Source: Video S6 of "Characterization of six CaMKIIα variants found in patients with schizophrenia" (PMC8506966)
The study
The authors take six variants of the kinase CaMKIIα found in patients with schizophrenia and test them in biochemical assays, HEK293 cells and cultured neurons. R396st is a stop mutation that removes a significant part of the association domain, the region used for assembly of the 12-subunit holoenzyme.

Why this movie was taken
It is part of the live imaging of CaMKII variants in dissociated rat hippocampal neurons (about 2 weeks in vitro, 34°C) given a chemical LTP stimulus (100 μM glutamate/10 μM glycine for 1 min, then washout). The neuron expresses GFP-CaMKII R396st. The single greyscale panel is presumably the GFP signal, brighter where there is more tagged kinase. A PSD-95 intrabody marking excitatory synapses was co-transfected in these experiments but does not appear as a separate channel. Frames are probably maximum projections of deconvolved z stacks (0.3 μm steps). No clock, stimulus mark or scale bar is visible in the supplied frames; the frame interval is not stated.

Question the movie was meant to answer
Does the distribution of GFP-CaMKII R396st between dendritic shafts and spines change after the stimulus, and if so, how?

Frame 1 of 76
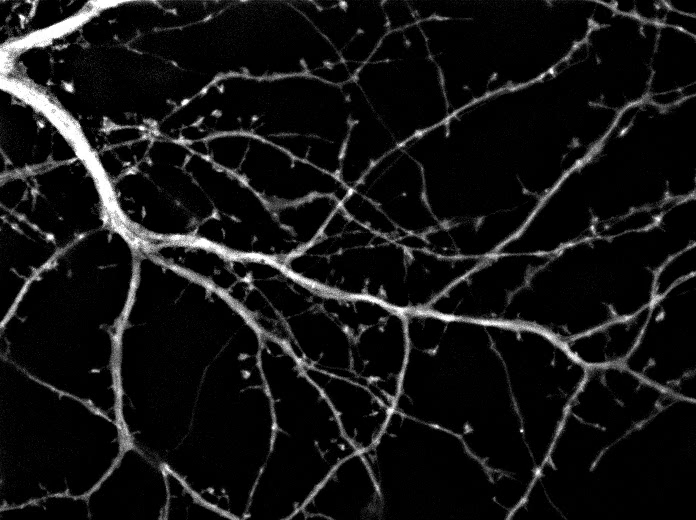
This hippocampal neuron has filled its dendrites with GFP-CaMKII R396st, a kinase that has lost much of its association domain. The thick primary dendrite divides into progressively thinner branches studded with spines, small protrusions that mostly carry excitatory synapses.

In wild-type neurons, known from other work, twelve CaMKII subunits assemble into a holoenzyme. Glutamate with the co-agonist glycine opens NMDA receptors, and Ca²⁺/calmodulin activates the kinase. Neighbouring subunits then phosphorylate each other at T286, and the holoenzyme binds the NMDA receptor subunit GluN2B and accumulates in spines, a step tied to synaptic strengthening. R396st probably keeps its catalytic and regulatory domains but should assemble poorly, losing the many-handed binding that holds a holoenzyme at the synapse. The experiment asks whether it can still move from shaft to spine.

At this point, presumably before the stimulus, the kinase looks largely soluble: it fills the shafts smoothly and continuously, without obvious clusters along most of them. Many spine heads are visible but generally no brighter than their parent shaft, with a few brighter exceptions on thin branches. The main dendrite is brightest, probably because of its larger volume, so its signal need not mean a higher kinase concentration. The smooth, unbeaded branches suggest a healthy cell.

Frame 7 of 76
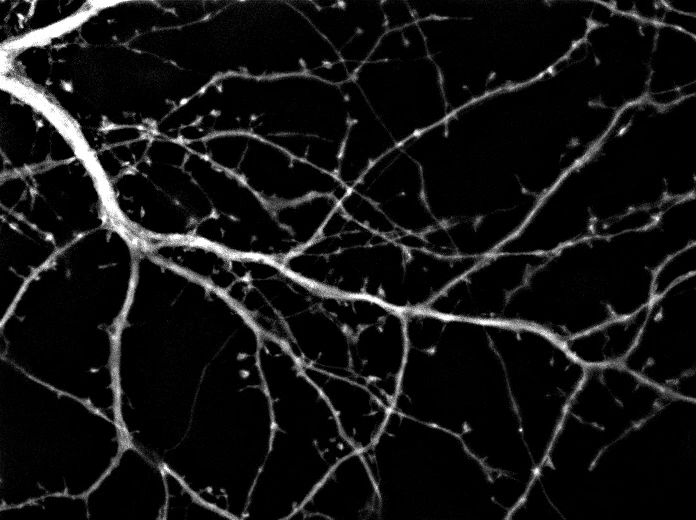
GFP-CaMKII R396st holds the same distribution over this interval. The kinase still fills the shafts smoothly, the spine heads keep roughly the same brightness relative to their parent dendrites, and the few bright spines and spots on thin branches were already there at the start. No wave of spine accumulation or shaft clustering is visible. With no stimulus mark, this is either a stable baseline or a period in which the mutant has not yet responded, so it cannot show whether R396st fails to translocate.

The steady shaft-to-spine balance suits a largely soluble kinase that diffuses between the two compartments, though an unchanging picture cannot reveal that exchange. A few spines differ slightly in outline, which may reflect the ordinary actin-driven motility of spine heads or small focus shifts. The dendrites remain unbeaded and the branches intact, so there is no sign of excitotoxic swelling.

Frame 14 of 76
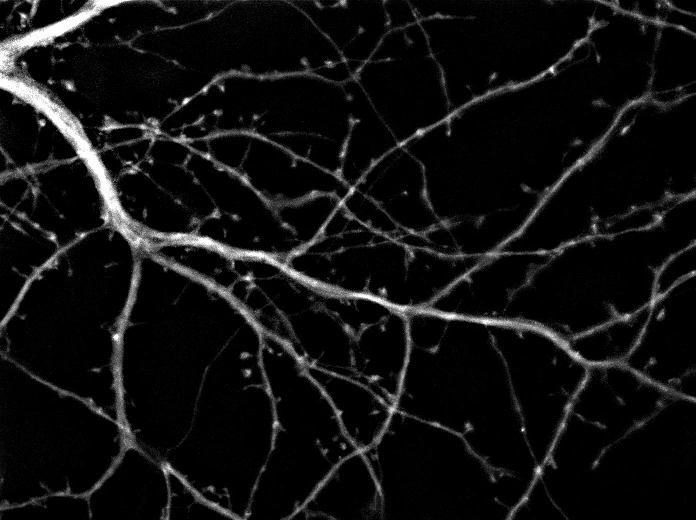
GFP-CaMKII R396st dims across the whole arbor in one step, after holding steady through the previous interval. The total signal falls by about 14%, and spine heads and unsaturated shafts lose roughly a quarter together, so their ratio hardly changes and no coordinated move into spines appears. Steady bleaching should have shown earlier, and the branches have not blurred as defocus would make them. GFP quenched by acid cytosol during glutamate-driven Ca²⁺ entry is a possible cause, as is a solution or illumination change. In a companion neuron movie from this study, presumably wild type, a similar drop comes just as the kinase turns punctate, so this may be the stimulus, though nothing marks it.

One site behaves differently. A bright patch in the shaft of the descending branch below the main fork becomes a compact spot and gains brightness while the shaft around it dims. It could be a small kinase cluster or a spine seen end-on. In the companion movie strong stimulation drives clusters at many shaft sites, so a single pre-existing spot is weak evidence.

The dendrites remain unbeaded, so there is no sign of an excitotoxic response so far.

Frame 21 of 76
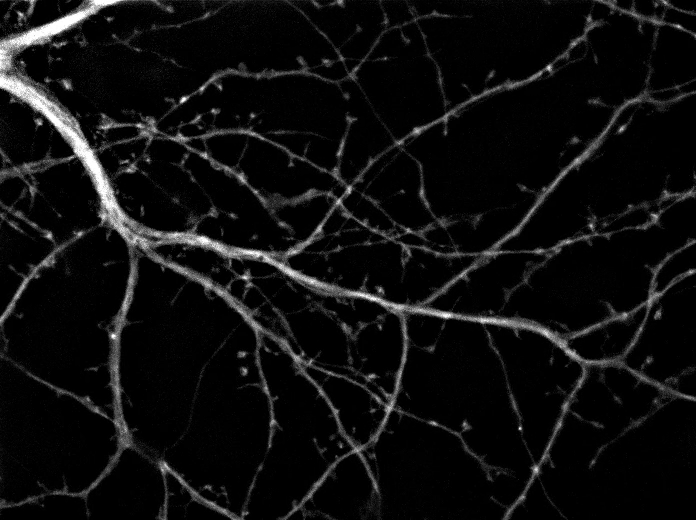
GFP-CaMKII R396st still shows no net shift into spines. Thin shafts and the spines they carry dim by a further tenth or so, and their relative brightness is nearly unchanged. This second loss follows an interval with none, so constant bleaching does not explain it well, and the processes stay as sharp as before, which argues against a focus change. A lasting change in the GFP signal itself, for example from acidified cytosol, remains possible, as do changes in illumination or bleaching.

The compact spot in the descending shaft has stayed in place on its dendrite and holds its brightness while the shaft around it fades. That makes a passing organelle unlikely and fits kinase or GFP held at a fixed site, or a spine seen end-on. Similar spots have not appeared across other shafts, so there is no widespread clustering.

Near the main fork, darker lengthwise streaks in the thick dendrite stand out more clearly. They are probably mitochondria or other organelles that exclude a cytosolic kinase, easier to see as the shaft drops out of saturation. The branches remain unbeaded. Without a stimulus mark, this stability still cannot be read as a failed response.

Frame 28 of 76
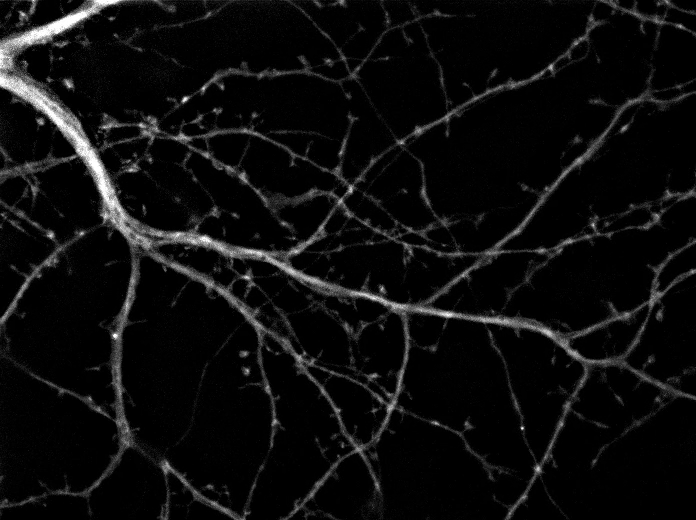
GFP-CaMKII R396st remains spread through the dendrites, with no net move into spines and no new shaft clusters. The arbor dims again by about a tenth, less than in each of the two previous intervals, and spines and shafts share the loss, so kinase has not passed from one to the other. A fall that starts abruptly and then slows looks more like a change in the cell's GFP signal or in imaging, with some bleaching, than bleaching at a fixed rate. In other work, whole-cell glutamate moves wild-type CaMKII to synapses within seconds (PMC7019030). No such redistribution appears in this neuron, but the unmarked stimulus leaves open when the kinase was challenged.

The bright spot in the descending shaft keeps its place, form and brightness, so it stands out more as its shaft fades. Its persistence suggests a stable local accumulation or an end-on spine, not a spreading clustering response. The dendrites stay largely smooth and spines keep their general shapes, so the neuron shows no clear excitotoxic swelling.

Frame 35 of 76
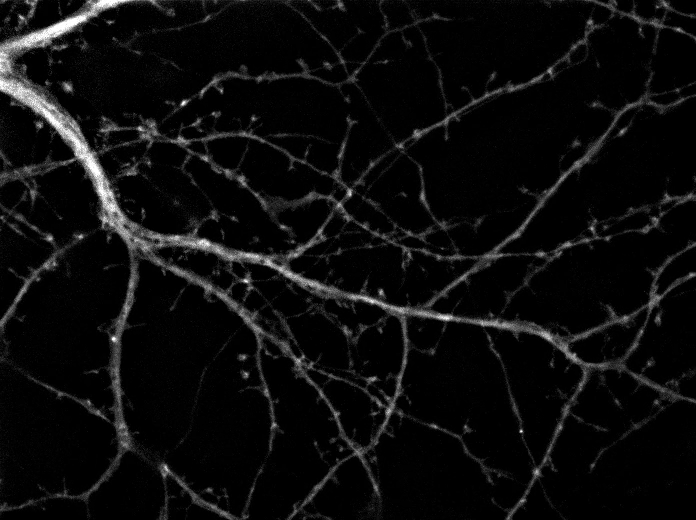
GFP-CaMKII R396st still divides between shafts and spines much as before. The shared dimming is slowing, and the typical spine head keeps its brightness relative to the nearby shaft, so the kinase shows no clear net gain at synapses.

The shape of the cell may be starting to change. In the thick dendrite around the main fork the kinase signal looks more mottled, and small dark gaps interrupt it. These gaps are probably mitochondria or other organelles that exclude the kinase, more visible as the shaft leaves saturation. Mitochondria rounding up under a Ca²⁺ load could look similar. On one thin distal branch, the segments between slightly thicker points have faded more than those points, an early hint of focal swelling, while the neighbouring thicker branches remain smooth.

The spot in the descending shaft persists at nearly the same brightness and is now about two and a half times as bright as its shaft. It has no new counterparts, so it still gives no sign of a spreading clustering response. Without a known stimulus time, this remains a lack of visible redistribution, not proof that the mutant failed to respond.

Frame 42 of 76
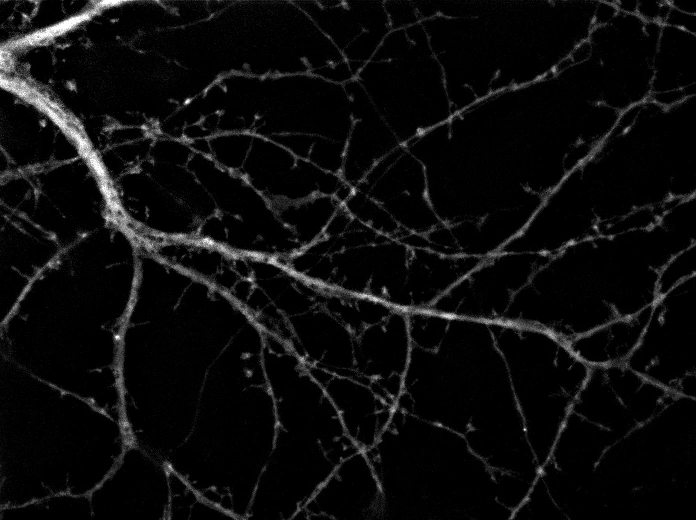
The neuron is beginning to bead: one thin distal dendrite now has rounded swellings joined by thinner, dimmer stretches, and a swelling on the long branch above it has brightened while its neighbouring shaft faded. GFP-CaMKII R396st fills these swellings as a soluble protein would, so their brightness need not mean clustering. In other work NMDA receptor overactivation causes such focal swelling together with mitochondrial and ER damage (PMC11816953). The cause here is a guess, since the stimulus is unmarked and no Ca²⁺ is measured.

The kinase still shows no clear shift into spines. A few spine heads stand out slightly more against their shafts, but most keep their earlier contrast. Weak binding is possible, though a shaft that thins beside a spine would give the same picture.

At the main fork, the small dark gaps persist and look rounder than the earlier lengthwise streaks. They are probably mitochondria or other membrane compartments that exclude the kinase. With beading nearby, swelling of these organelles becomes a more likely explanation, although loss of saturation also makes them easier to see.

The spot in the descending shaft is little changed and has gained no obvious counterparts in neighbouring shafts.

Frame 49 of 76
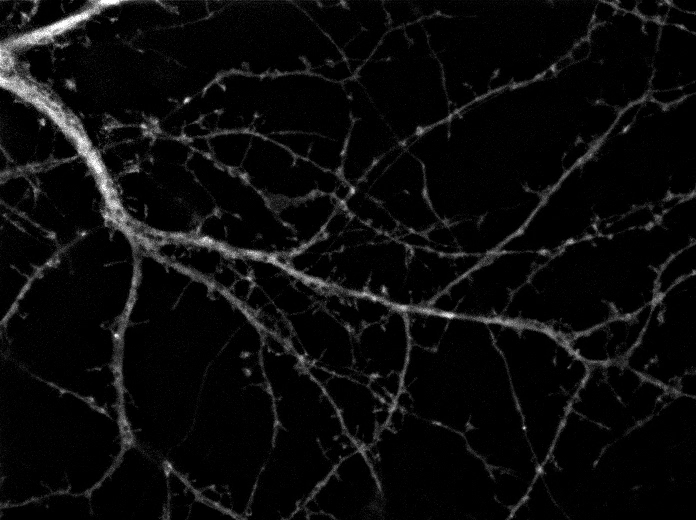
Focal swelling continues: on the thin distal branch the swellings keep their signal while the stretches between them grow fainter, and one side branch of the main dendrite has become kinked and knobbly along its distal part. The swelling is patchy, since the thicker oblique branch nearby remains even. This looks like the start of dendritic injury, which in other work can follow NMDA receptor overactivation, but the movie shows no Ca²⁺ signal or stimulus time to confirm it.

GFP-CaMKII R396st shows no convincing shift into spines. The median spine-head-to-shaft ratio is about a tenth above its value at frame 7, and about a fifth of heads have gained more than half again. Thinning shafts can raise that ratio without any binding. In the companion movie, presumably wild type, the kinase instead leaves the shafts and collects into sharp puncta at spines and along shafts, a change not seen here.

Within the thick dendrite, lengthwise dark streaks and small rounder gaps are both visible, so the kinase still surrounds organelles, probably mitochondria in mixed shapes. The spot in the descending shaft is a little fainter but in place, and no similar compact shaft clusters have joined it.

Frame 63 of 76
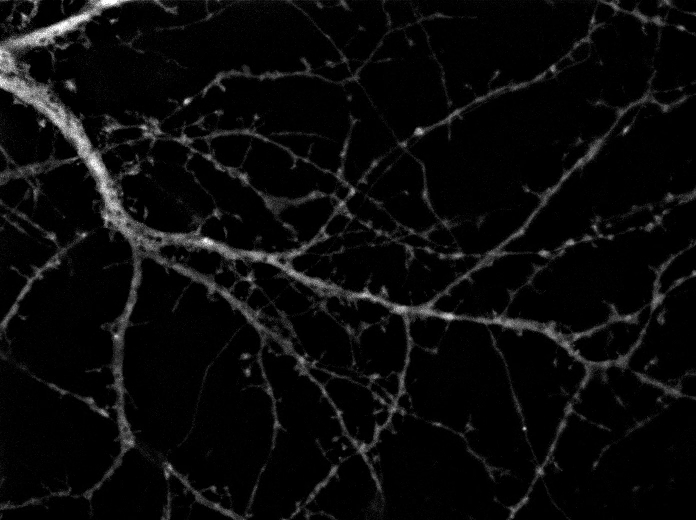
The neuron's thin dendrites are now clearly beaded in places. On the distal branch, bright rounded swellings are strung along faint connecting stretches, and a swelling on the long branch above has gained signal since frame 49 while the shaft beside it dimmed. Soluble GFP-CaMKII R396st is probably pooling where the dendrite widens and thinning where it narrows. Neighbouring thicker branches are not beaded and the arbor remains connected, so the damage is local. In other work, brief NMDA exposure causes beading of this kind (PMC12502544), but the stimulus and Ca²⁺ are not shown here.

The kinase still shows no general move into spines: the median spine-head-to-shaft ratio is close to where it began, as expected if the truncated kinase stays mostly soluble.

Inside the thick dendrite, small, round kinase-free gaps stand out at the fork and along its upstream edges. They probably mark mitochondria or vesicular compartments. Alongside beading, organelle swelling is a reasonable explanation, although organelle markers would be needed.

Just beyond the fork, an already bright patch of shaft is now about 1.7 times as bright as the shaft on either side. It may be a local accumulation or thicker cytoplasm. The spot in the descending shaft is dimmer, but still about two and a half times as bright as its own fading shaft. These isolated sites do not add up to coordinated shaft clustering.

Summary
In wild-type neurons, known from other work, Ca²⁺/calmodulin activates the twelve-subunit CaMKII holoenzyme, which binds GluN2B and accumulates in spines. R396st lacks much of the association domain, so it probably assembles poorly and loses that multivalent hold. Timing is given by frame number because neither the frame interval nor the stimulus is marked. The 76 frames hold only 11 different images, each held for about seven frames.

In frames 1 and 7 the kinase fills shafts and spines smoothly and keeps its brightness. By frame 14 the whole arbor dims in one step, then dims more slowly, with spines and shafts losing signal together. The abrupt start is not what steady bleaching gives, and the processes stay sharp. It may mark the stimulus, perhaps through acid quenching of GFP, but this is a guess. A spot in the descending shaft sharpens by frame 14 and stays. From about frame 35, round kinase-free gaps break up the thick dendrite. Thin dendrites begin to bead by frame 42 and are clearly beaded by frame 63, most strongly on one distal branch at frame 70. No coordinated spine accumulation or widespread shaft clustering appears.

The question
GFP-CaMKII R396st shows no clear redistribution between shafts and spines. Across about 155 candidate spine heads and small side spots, the median head-to-shaft ratio stays within about 12% of its value at frame 7. At most about a fifth of them gain more than half again, and shaft thinning could produce that. In a companion neuron movie from this study, presumably wild type, the kinase leaves the shafts and collects in sharp puncta within one image, and the same measure later finds about two fifths of heads gaining that much. The mutant's result agrees with other work in which truncated, hub-less CaMKII monomers failed to accumulate at synapses after chemical LTP, although full-length monomers did (PMC12236485). That makes loss of the domain itself, not only loss of the twelve-subunit assembly, a possible cause. The answer is partial: the stimulus is unmarked, there is no Ca²⁺ readout or PSD-95 channel, and this is one cell. The movie cannot identify the failed step.

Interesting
1. Thin dendrites bead from frame 42 to frame 70 while round kinase-free gaps spread in the thick dendrite. On one distal branch the contrast between swellings and connecting stretches about doubles between frames 7 and 70. Both suggest local excitotoxic stress, with mitochondria or ER swelling under a Ca²⁺ load. I am confident of the beading, less so of the cause, and loss of saturation helps unmask the gaps. Organelle markers, a volume dye and a Ca²⁺ sensor, with and without stimulation, would test this.

2. The descending-shaft spot lies at a site already bright in frame 1, gains brightness by frame 14 as the shaft dims, and stays to frame 70, when it is about three times as bright as its shaft. It could be a small kinase aggregate or an end-on spine. Confidence that it is a cluster is low; z stacks and photobleaching recovery would separate bound from freely exchanging kinase.

3. A thin process with few spines carries a small bright spot that stays at the same site from frame 1 to frame 70. It may be an axonal varicosity containing the mutant kinase. Confidence is low to moderate; axonal and presynaptic markers would test it.

